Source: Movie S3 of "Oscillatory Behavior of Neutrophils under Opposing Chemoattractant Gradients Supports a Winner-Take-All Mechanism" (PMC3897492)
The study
The authors put primary human neutrophils, isolated from the blood of healthy volunteers, in a fibronectin-coated microfluidic channel, apply defined chemoattractant gradients across its width, track single cells, and compare the tracks with a mathematical model of chemotaxis.

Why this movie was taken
It is the two-gradient condition, to be compared with a uniform attractant and a single gradient. Two attractants, IL-8 (10 nM) and LTB4 (15 nM), form opposing linear gradients across the channel, which is about 350 µm wide; which side carries which attractant is not stated. Solutions flow continuously through the channel (0.02 mL/h); the flow direction in the image is not stated. Single panel, unlabelled cells, transmitted light (methods: DIC, 10X). Coloured dots and lines are manual tracks of randomly selected cells; the colours only tell tracks apart and some are reused. Methods give one image every 10 s; no clock is printed and this movie's total duration is not stated. 360 frames. Scale bar 50 µm.

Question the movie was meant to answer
How do individual neutrophils move across the channel over time when exposed to two opposing attractant gradients?

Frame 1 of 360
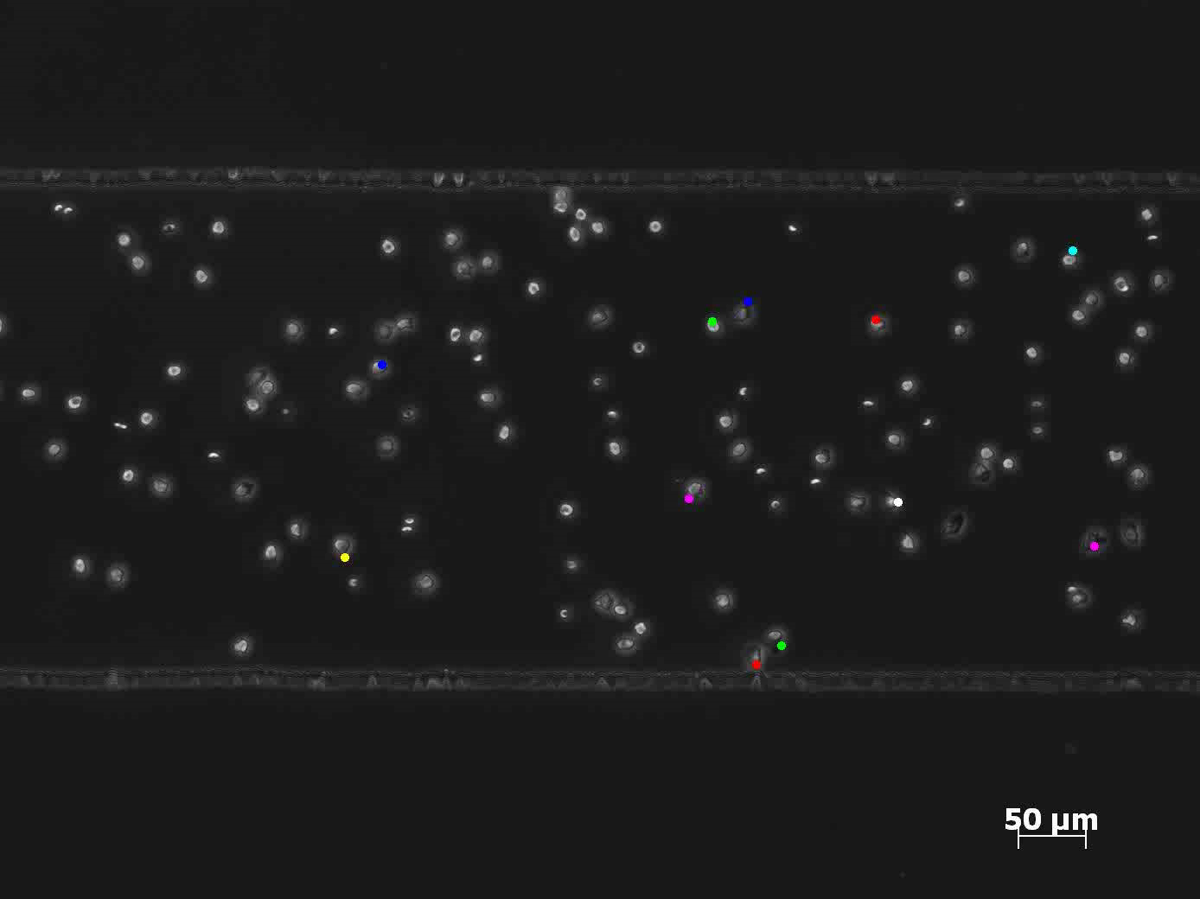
These are primary human neutrophils settled on fibronectin between the two channel walls, and they must choose between two attractants that each grow stronger toward an opposite wall. In work on isolated neutrophils, IL-8 is sensed through CXCR1 and CXCR2 and LTB4 through BLT1, all mainly Gi-coupled receptors. A small difference in receptor occupancy across the cell is amplified into a front, where PI3K and Rac drive actin assembly, and a rear, where RhoA and myosin II contract, while integrins grip the fibronectin. Receptors also desensitise with exposure, so a cell climbing one gradient may lose sensitivity to it and become more responsive to the other. The movie therefore tests whether cells commit to one source, stall where the signals balance, or turn back and forth between them.

At the start, roughly a hundred cells lie scattered across the whole width, with no clear build-up along either wall, so the population shows no obvious preference yet. Most are compact and round, suggesting weak spreading or little polarity. A few are broader and flatter, or elongated, and have probably begun to adhere and spread. The tracked cells carry only starting dots, and a single frame cannot show whether any are already migrating.

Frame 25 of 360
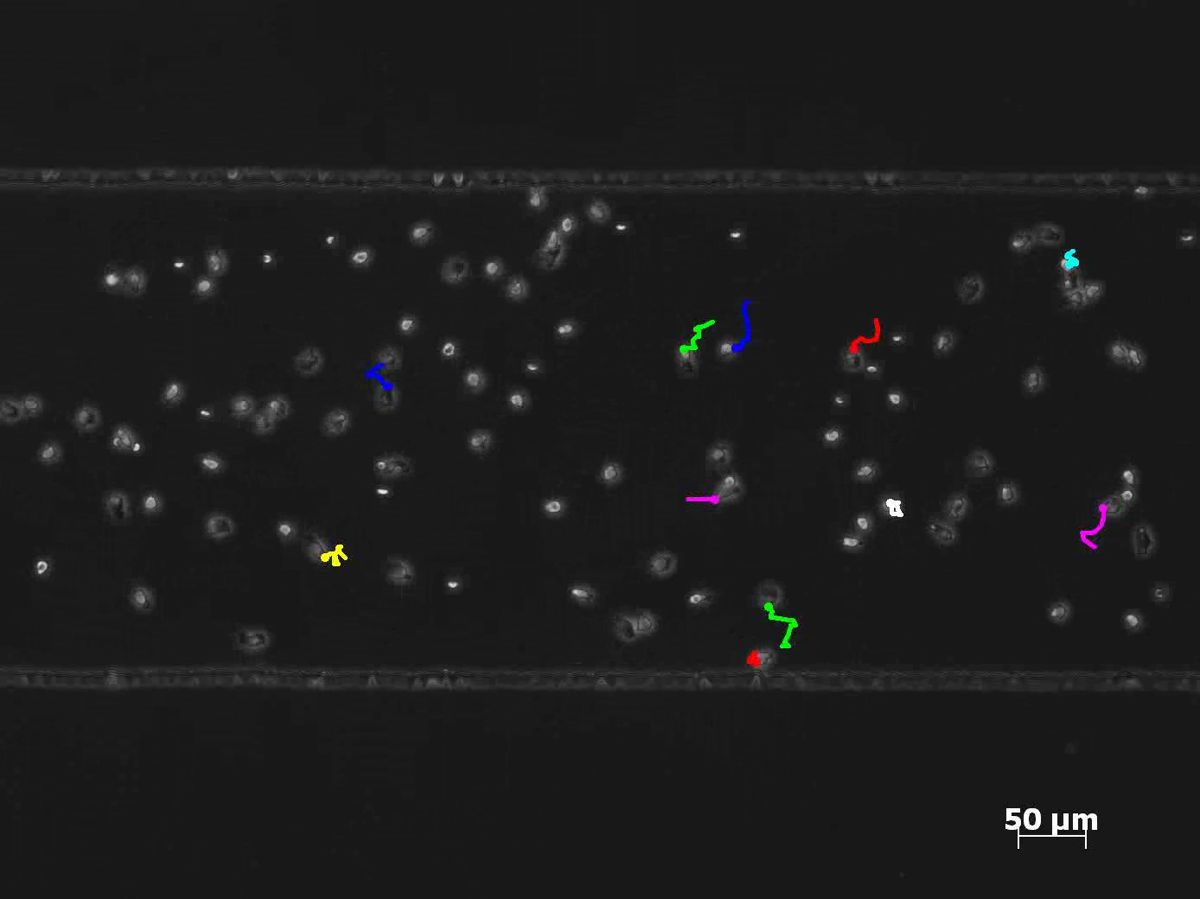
The neutrophils are now crawling, and several steer away from their nearer wall toward mid-channel. Over about four minutes, three tracked cells from the upper part of the channel move inward by roughly 20–35 µm, while one beside the opposite wall and another in that half move the other way. Flow or drift would not carry cells in opposite directions across the channel, so this points to active migration. One explanation is that receptors for the nearby attractant are close to saturation or desensitised, making the weaker, distant attractant easier to read as a direction; these tracks cannot separate the two.

The response is uneven. Four tracked cells make little net progress, including one at each side of the channel, another doubles back, and a mid-channel cell moves along the channel, stretching as it meets neighbours. Their fronts are probably still unstable or their cues nearly balanced. Some initially round cells migrated, so compact shape was a poor guide to inactivity.

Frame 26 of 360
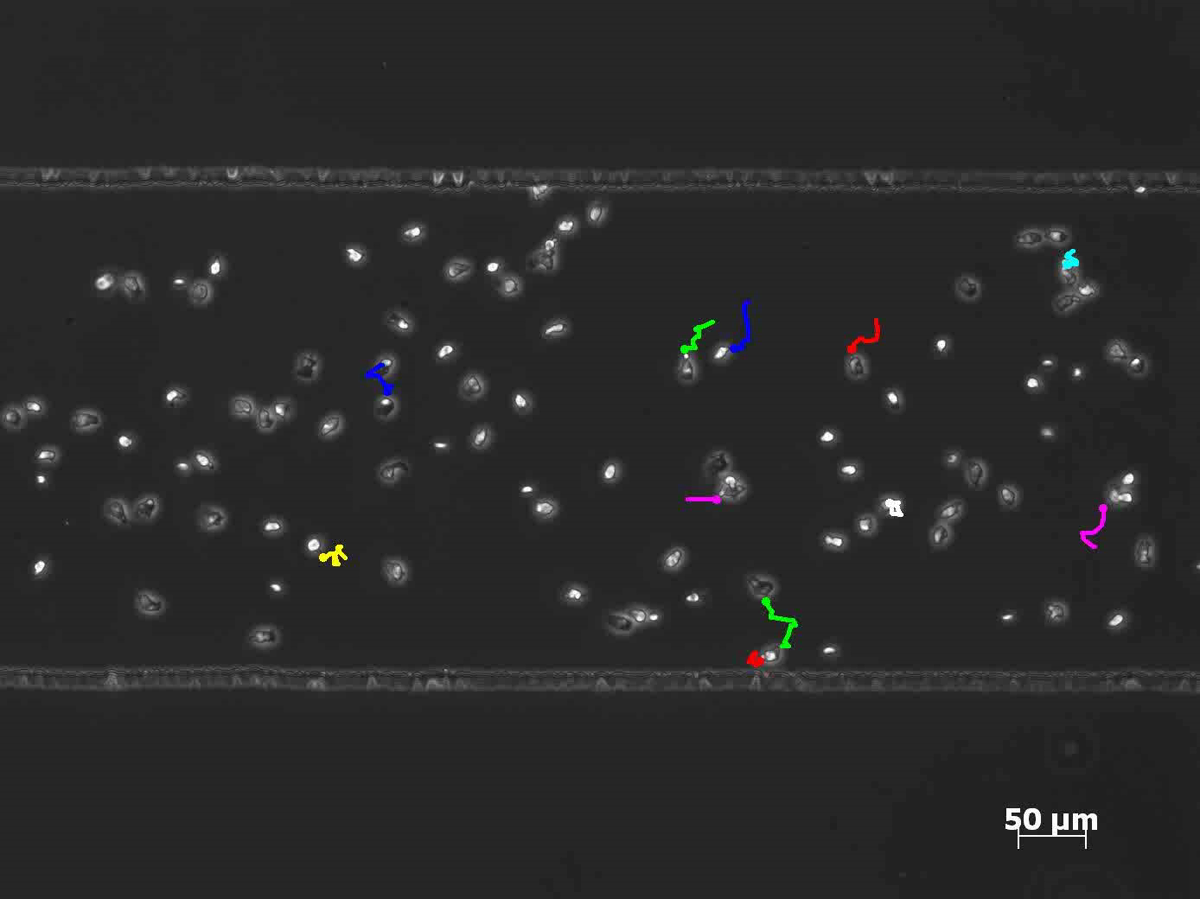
The neutrophils have made little net progress, but rather more than one 10 s step allows. Cells across the field shift about 3.6 µm, against about 1.5 µm between neighbouring images, and contrast changes at the same moment, so this is probably a join in the recording with roughly 20–30 s missing. Most tracks barely lengthen; the cell leaving one wall advances roughly 5 µm further inward, and a cell left of centre adds a few micrometres toward mid-channel. Both continue their earlier headings, consistent with fronts that persist over tens of seconds.

The sharper image suggests that many cells are polarised. One tracked cell, having moved inward, is pear-shaped, with its narrow end toward its old path and its broader end toward mid-channel, probably a contractile rear behind an actin-rich front. Because the imaging changed here too, this does not show that polarity arose now. The mid-channel cell that had stretched is now pressed against a neighbour, so the two are hard to tell apart.

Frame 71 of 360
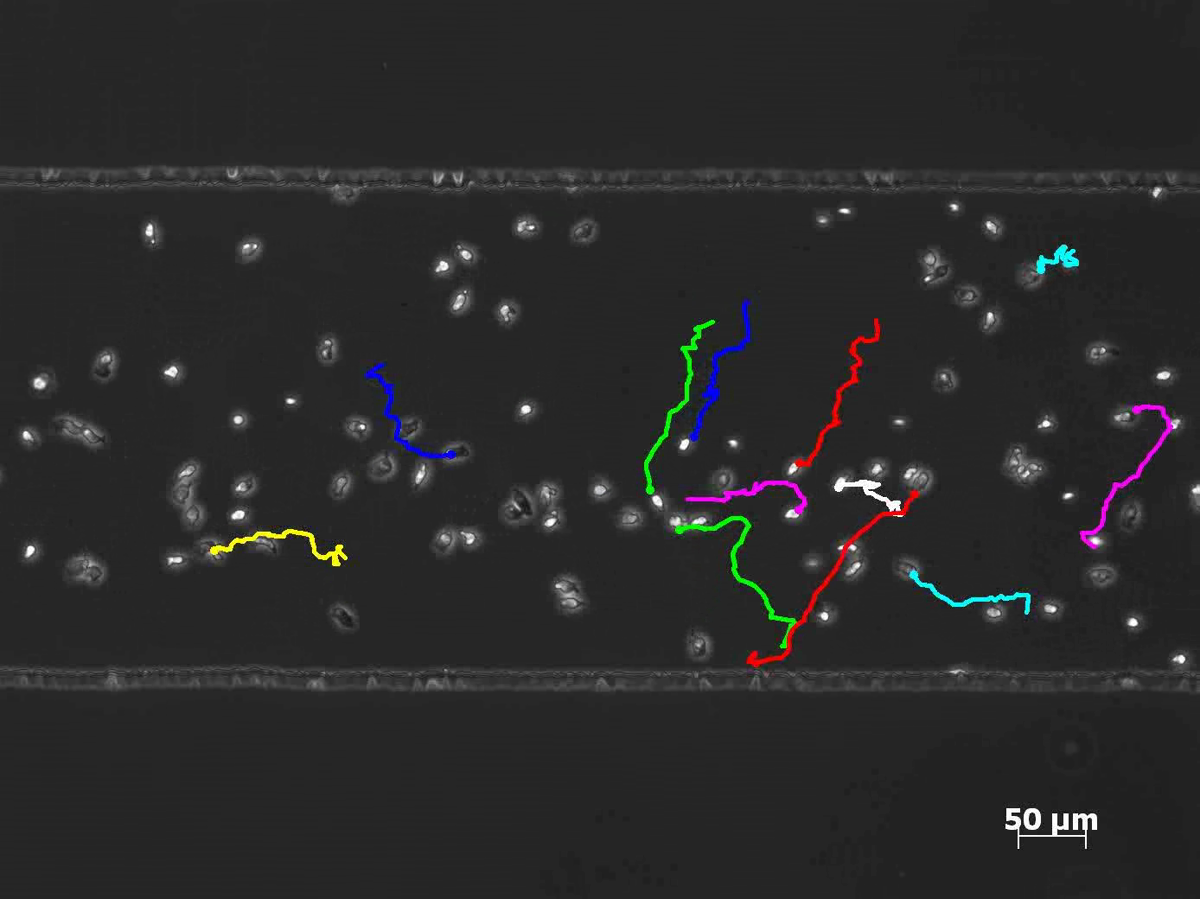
The neutrophils are now converging on a central band from both sides, and several turn along the channel once there. Over about 7.5 minutes, three tracked cells from the upper half crawl roughly 65–105 µm across the channel, two passing the midline. The cell that had stalled beside the lower wall advances about 125 µm inward, so its early pause was not unresponsiveness; the one near the upper wall still lingers.

Directional persistence gives way near mid-channel. The left-hand cell, another from the lower half and the one near the right edge curve from crossing to lengthwise paths, heading both ways along the channel, which argues against flow dragging them. Probably the opposing IL-8 and LTB4 signals nearly cancel across each cell there, leaving the existing front to set the heading. Desensitisation could shift that balance point, and LTB4 released by the neutrophils themselves could also draw them together. No tracked cell has yet made a long return toward its starting wall.

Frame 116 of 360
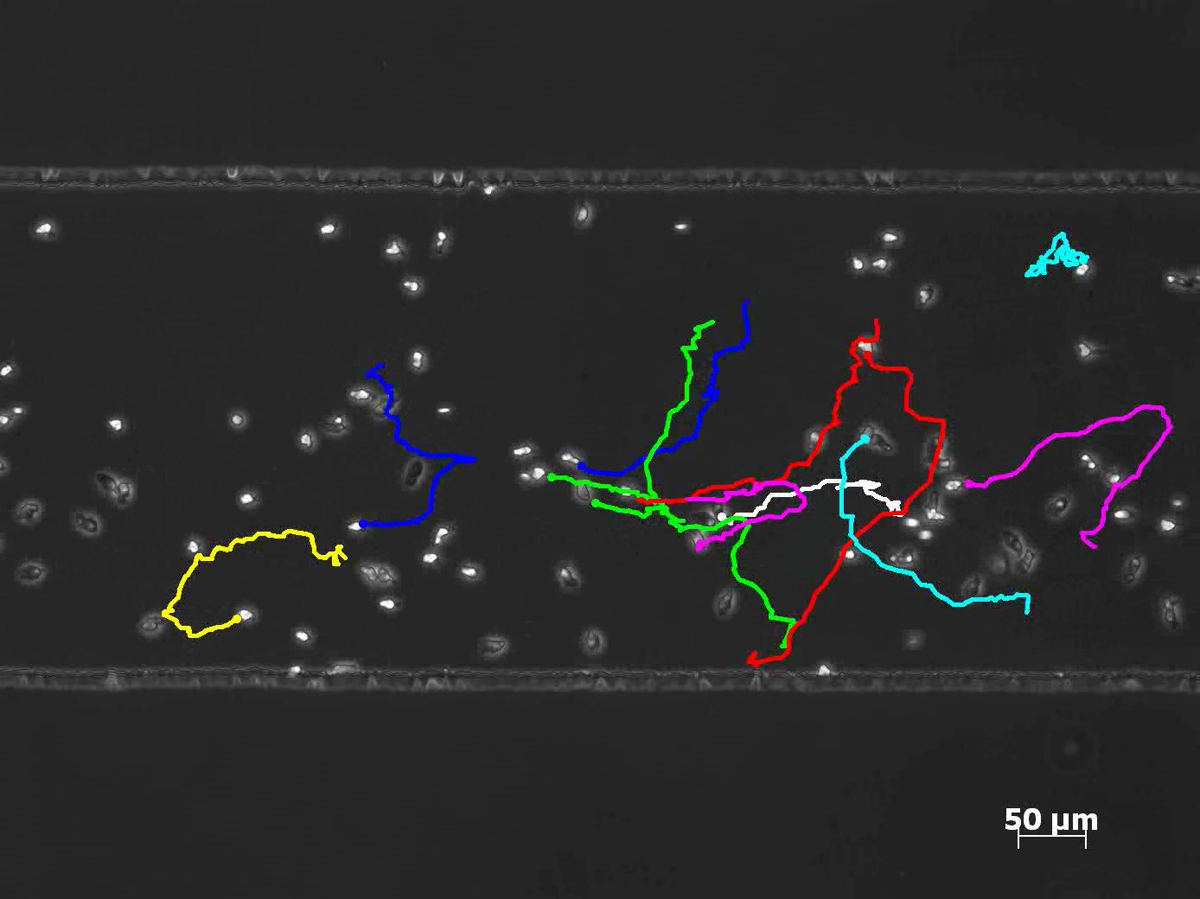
The neutrophils reaching mid-channel do not settle; they keep crawling, turn and sometimes pass the band, as expected if the balance point moves with each cell's receptor state. Over these 7.5 minutes, the cell from the lower wall climbs another roughly 100 µm, well into the upper half, and another lower-half cell climbs about as far to the midline. The left-hand cell reverses and drops about 50 µm farther into the lower half, while its neighbour loops some 60 µm back toward the lower wall and then turns along the channel, the first long return. Probably, receptors for the attractant being climbed desensitise until the one left behind regains influence. The cell near the upper wall still wanders in place.

Most mid-channel tracks now run lengthwise the same way, including one that U-turned to do so. This weakens my earlier case against flow: attached cells are crawling, but shear, or neutrophil-released LTB4 carried downstream, could bias them where the cross-channel cues nearly cancel.

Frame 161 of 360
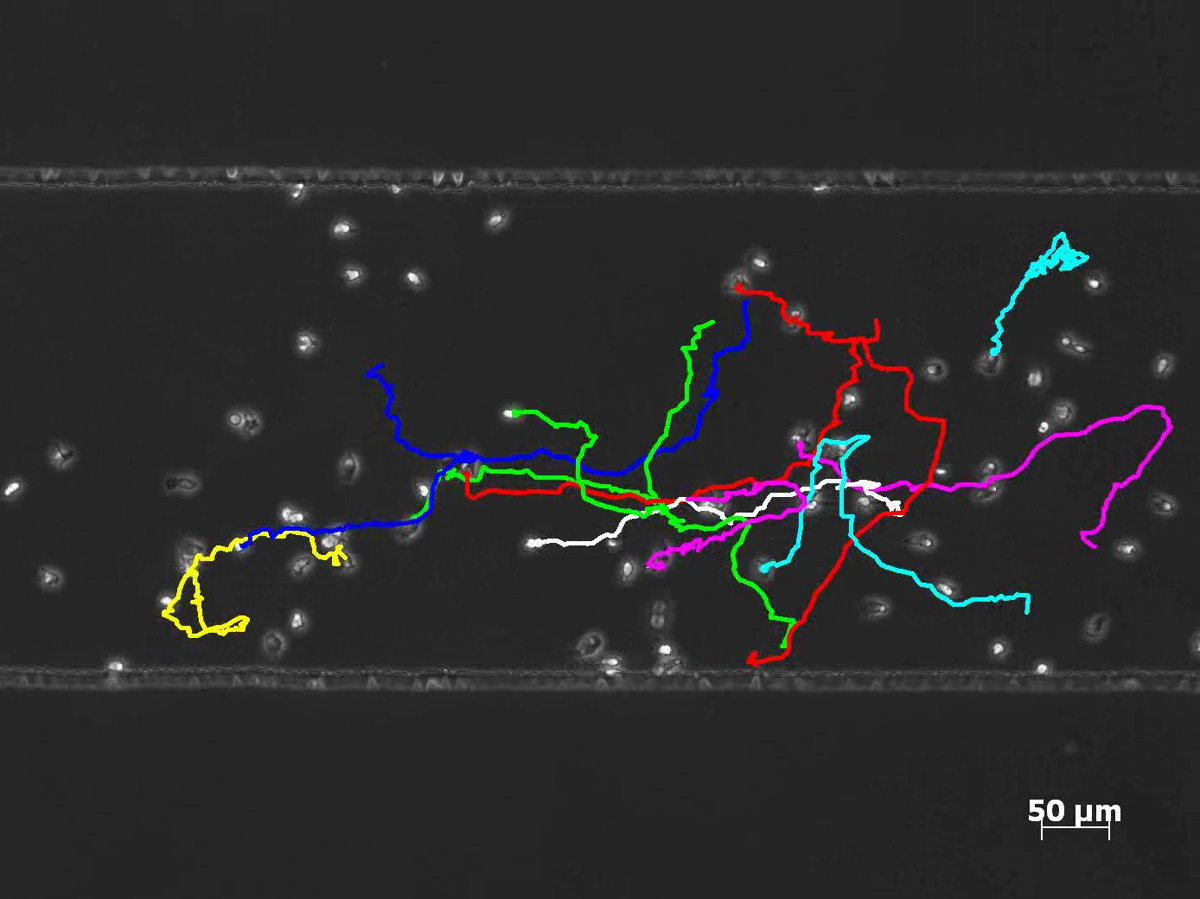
The neutrophils are still turning between the two sources rather than settling. The neighbour that had headed back toward the lower wall turns again and climbs about 45 µm inward. A cell that had crossed up from the lower half reverses and drops about 95 µm, and another leaves the mid-channel band for the upper half. Such repeated reversals fit receptor sensitivity alternating between IL-8 and LTB4, though the tracks do not show receptor state. The long-lingering cell near the upper wall finally moves some 65 µm inward. Not all turn back: the cell from the lower wall continues to within about 70 µm of the upper one.

Nearly all lengthwise movement now runs the same way, up to about 140 µm in 7.5 minutes. That is a normal neutrophil crawling speed, so these are attached, migrating cells. Most tracked cells in the study's uniform-LTB4 and single-gradient movies drift toward the same side of the image, so the bias does not need opposing gradients, and a trail of released LTB4 would probably be swamped in uniform LTB4. Shear is a likely cause: in other work neutrophils on ICAM-1 crawled downstream (PMC10651737). The flow direction here remains unknown.

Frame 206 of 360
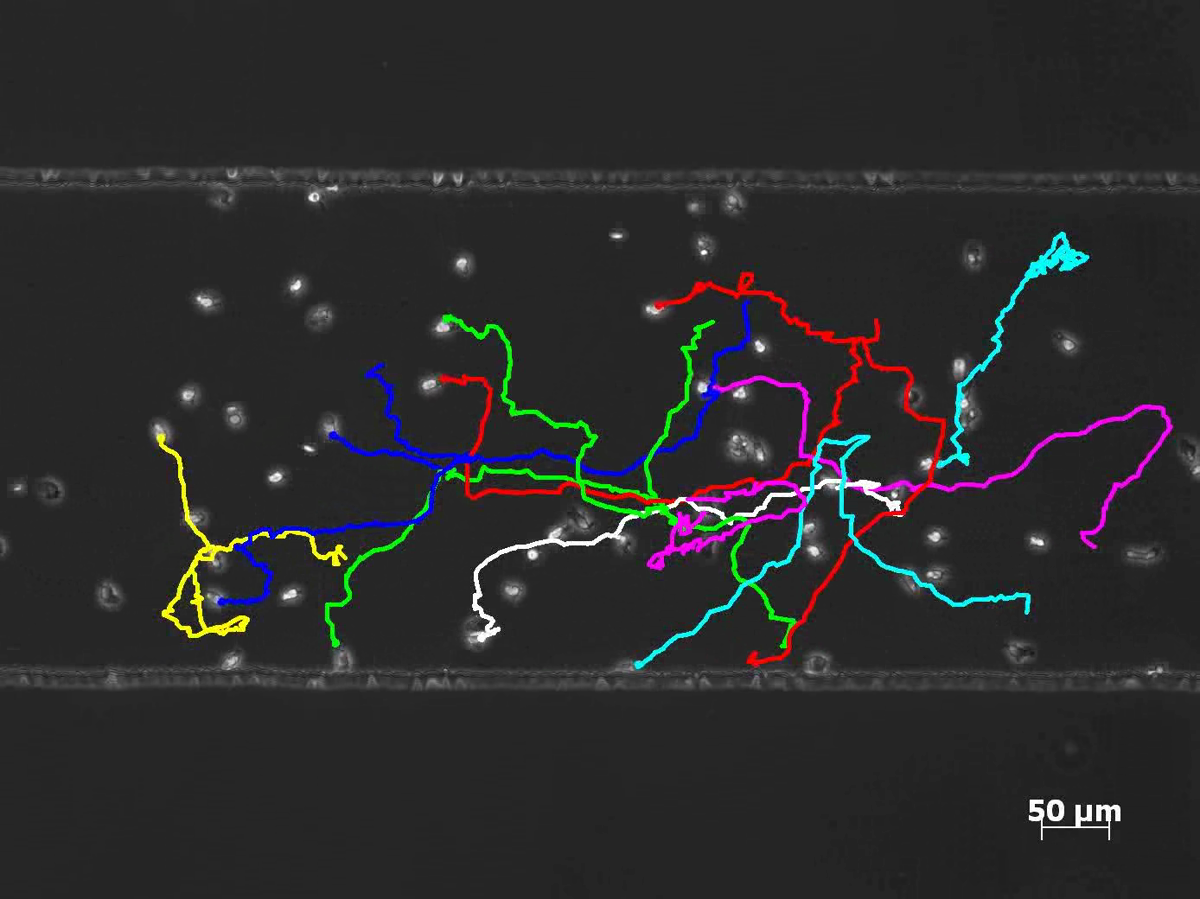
The neutrophils are now fanning out of the central band toward both walls, so it is a zone they pass through rather than a resting place. Three tracked cells that had come together there part: one that came from the upper half climbs back about 70 µm, one descends roughly 95 µm almost to the lower wall, and one keeps on along the channel. Since they left from nearly the same spot, local concentration alone cannot set direction; differing receptor sensitivity from past exposure is a likely reason, though random turning of the front could contribute.

Other cells also swing widely. The cell that had looped near the lower wall pauses, then climbs some 90 µm to mid-channel, mostly at about 20–25 µm/min. The one that had turned downward reaches the lower wall, and the former lingerer by the upper wall crosses the midline. The cell that had climbed from the lower wall stops approaching the upper one and turns along the channel, so cells need not reach a source before changing course. The shared lengthwise bias persists.

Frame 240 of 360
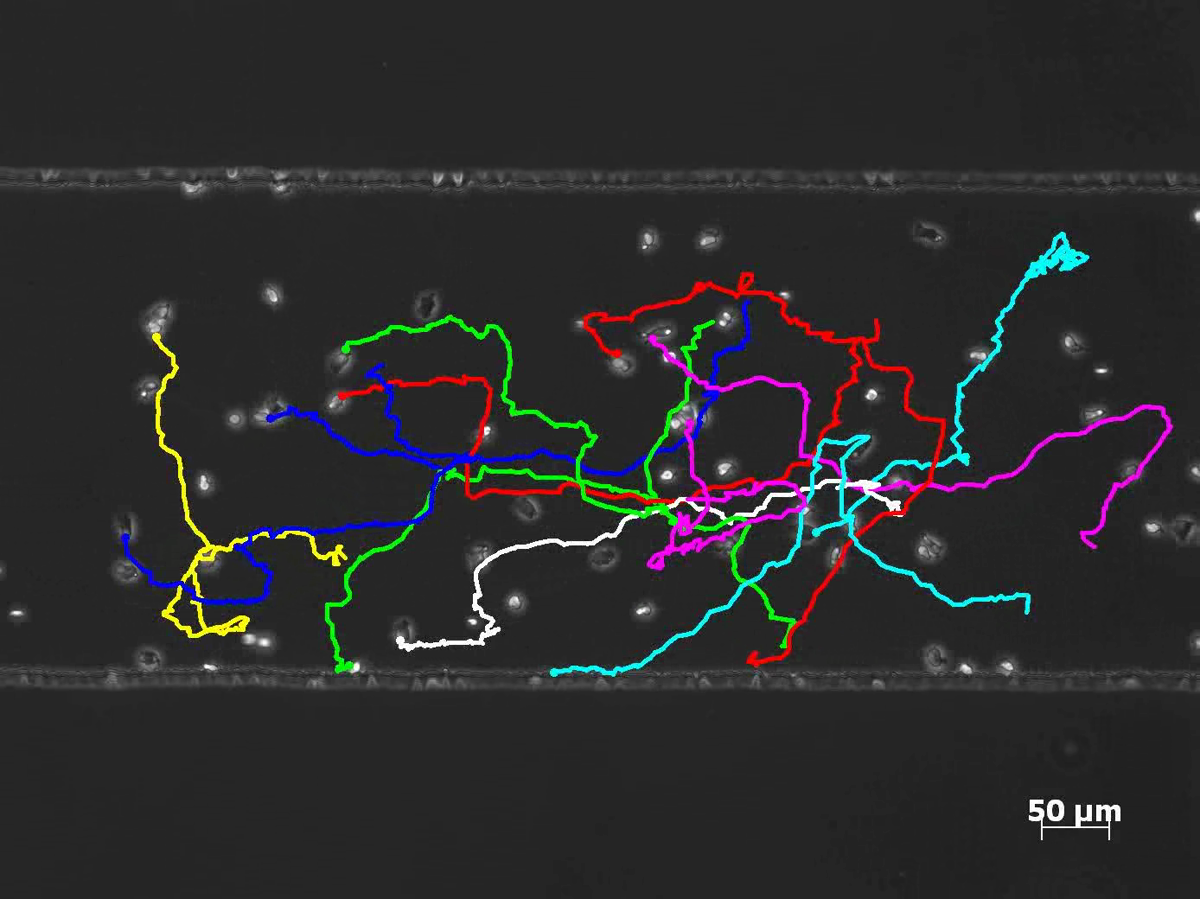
The neutrophils keep switching course, but those at the lower wall linger there for now. One cell reaches the wall and sits against it for about five minutes, while another slides roughly 60 µm along it. At the wall the front cannot advance farther toward that source, and their receptors have perhaps not yet desensitised enough for the distant signal to win; simple contact guidance or trapping in the corner could also hold them.

Elsewhere the reversals continue. The cell that climbed from the lower wall hooks around in the upper half and heads back about 30 µm toward mid-channel, partly against the shared lengthwise direction, so that bias does not rigidly dictate its path. A cell that had lingered in the central band climbs some 70 µm to the midline, the former looper continues about 75 µm into the upper half, and the left-hand cell turns up from the lower half and climbs about 50 µm. The former upper-wall lingerer moves deeper into the lower half. Several others mainly crawl lengthwise at about 8–13 µm/min, well off the midline too, so lengthwise travel is not restricted to a single balance line.

